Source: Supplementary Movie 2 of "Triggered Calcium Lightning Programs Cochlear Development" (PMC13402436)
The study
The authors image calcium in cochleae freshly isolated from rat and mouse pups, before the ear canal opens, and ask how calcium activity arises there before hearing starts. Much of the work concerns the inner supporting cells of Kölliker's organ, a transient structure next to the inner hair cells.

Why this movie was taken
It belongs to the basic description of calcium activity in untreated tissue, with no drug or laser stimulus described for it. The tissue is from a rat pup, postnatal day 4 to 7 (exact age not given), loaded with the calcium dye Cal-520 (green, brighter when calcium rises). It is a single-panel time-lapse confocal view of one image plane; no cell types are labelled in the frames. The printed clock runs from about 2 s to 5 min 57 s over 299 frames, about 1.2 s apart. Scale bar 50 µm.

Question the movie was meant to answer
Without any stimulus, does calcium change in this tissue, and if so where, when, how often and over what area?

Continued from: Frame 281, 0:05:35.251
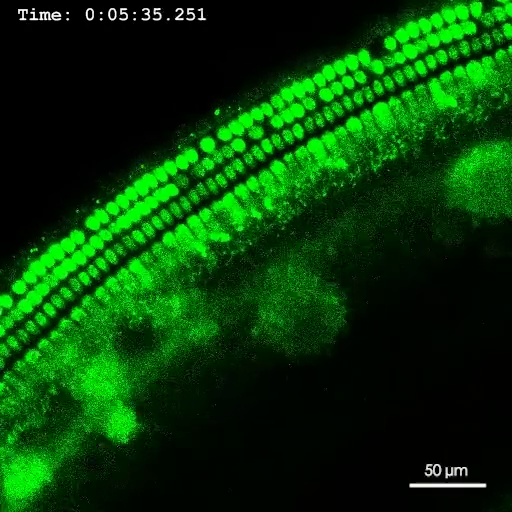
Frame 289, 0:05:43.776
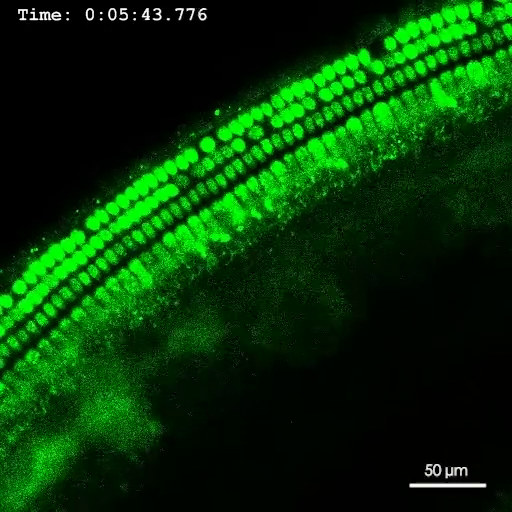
Kölliker's organ is clearing the wide calcium rise while its last foci finish spreading. The medial group that started by 335.3 s widens from roughly 22 to 32 µm in the first second (edge near 5 µm/s), then reaches only about 42 µm by 340.6 s as Cal-520 falls. That again fits ATP diluting and being degraded while pumps clear the cells. Its lateral neighbour dims throughout, consistent with its earlier start.

A third group, on the medial side of the dark area, brightens to about 30 µm long by 338.5 s, then fades. The dark area never joins, even with active cells around it, although the same cells responded to an event near 40 s. They are therefore loaded, and a local failure to respond, perhaps from fewer available receptors or emptier stores, is likelier than missing dye. The field-edge group dims more slowly while lengthening along the organ.

The original pair is near rest by 343.8 s, about 19 s after it began. The grainy band dims too, except toward that same field edge, where it stays raised. The hair cells remain sharp and show no clear response.

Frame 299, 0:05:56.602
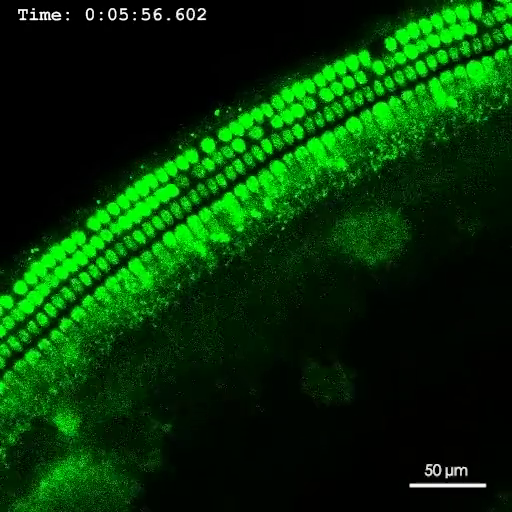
Kölliker's organ ends the recording as it began, with supporting cells firing spontaneously at separate sites. A group about 65 µm medial to the inner hair cells starts at 345.9 s, is roughly 25 µm long at 347 s, widens to 34 µm in a second, then only to about 50 µm by 356.6 s. Its edge slows from about 4 to 0.5 µm/s as Cal-520 falls, again fitting diluting ATP. A weaker group grows from about 11 to 30 µm some 140 µm medial, again in nearly black tissue, then dims. A third, also starting near 345.9 s, spreads from the field edge to nearly 80 µm; its origin may lie outside view.

The previous wave fades, but the grainy band's raised zone extends medially by about 350 s. A compact group, about 16 µm across, fires abruptly at the last frame at the edge of the grainy band toward the field edge. It lies about 70 µm from the dark area, which stays quiet throughout. Its cells had only weakly raised calcium during the previous wave, so they were probably still able to fire.

The hair cells show no clear response; saturation in the outer rows still limits that conclusion, and one frame per second is too slow to catch single inner hair cell action potentials.

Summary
In this pre-hearing rat cochlea, supporting cells of Kölliker's organ repeatedly raise calcium without any stimulus. From other work, the likely sequence is ATP release, P2RY1-driven store release and spread through ATP and gap junctions (PMC7015667, PMC6077211); this movie tests none of these steps. A typical event starts in a group under about 25 µm across, spreads at about 4 to 17 µm/s in its first second, slows to about 1 µm/s, and is mostly cleared within roughly 10 to 15 s.

Two small patches were already active in the first frame; the first large wave began at 3.2 s, and several sites were active by 18 s. The longest gap between starts was 18 s, from 68 to 86 s. One site refired after about 22 s. A large wave filled about 64 µm by 174 s. At 212.5 s calcium rose first among the outer hair cells, then crossed the pillar strip to Kölliker's organ, mainly in cells between the hair cells. A wider rise followed a pair of events that began at 324.6 and 325.6 s, and separate groups were still active at 356.6 s. Hair cells showed no clear response; many outer ones were saturated, and one frame per second is too slow for single action potentials.

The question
Yes, calcium changes without a stimulus. Most activity lies in presumed Kölliker's organ, about 30 to 140 µm medial to the inner hair cells, sometimes reaching the grainy band and once the outer hair cell region. Roughly 70 separate starts occur in six minutes, about 12 per minute and irregularly timed; the figure runs from about 65 to 95 with the detection threshold and includes fragments of the wider rises. Areas range from about 7 µm to about 75 µm for single discs and 100 µm for merged or travelling waves. The 29.9, 170.8, 239.2 and 356.6 s frames show recovery, a saturated wave, new beside fading groups, and continuing activity. One sample, one plane, unlabelled cells and occasional focus steps limit generality. In live mice waves are smaller, and very large explant waves have been attributed to damage (PMC11695946), so the largest events here need not match the intact ear.

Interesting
1. Two sites far apart (about 240 µm near 213 s, 160 µm near 325 s) started within about a second of each other. The faint band between them rose only after both had started, so it did not visibly link them. Chance is likely with this many events; low confidence in coupling. Comparison with shuffled event times, faster imaging and gap-junction block would test it.

2. The event at 212.5 s began on the outer side and reached the grainy band about a second later and Kölliker's organ after two to three, the reverse of the order described elsewhere, where Deiters' cells are thought not to start waves (PMC6484507). The outer cells also stayed raised long after the grainy band had recovered. I am fairly sure of the order in this plane and of the rise lying between the hair cells, less of the cell types; a link below the plane is possible. Deiters' and pillar cell markers, z-stacks and purinergic block would help.

3. Nearly the same site gave a small response at 143 s and a large one at 170 s; another refired after about 22 s, and one patch that responded near 40 s stayed dark inside a wide rise at 330 to 340 s. Recovery state or ATP amount may set wave size; moderate confidence. Paired ATP puffs at varied intervals, with an ATP sensor and store depletion, would separate these.

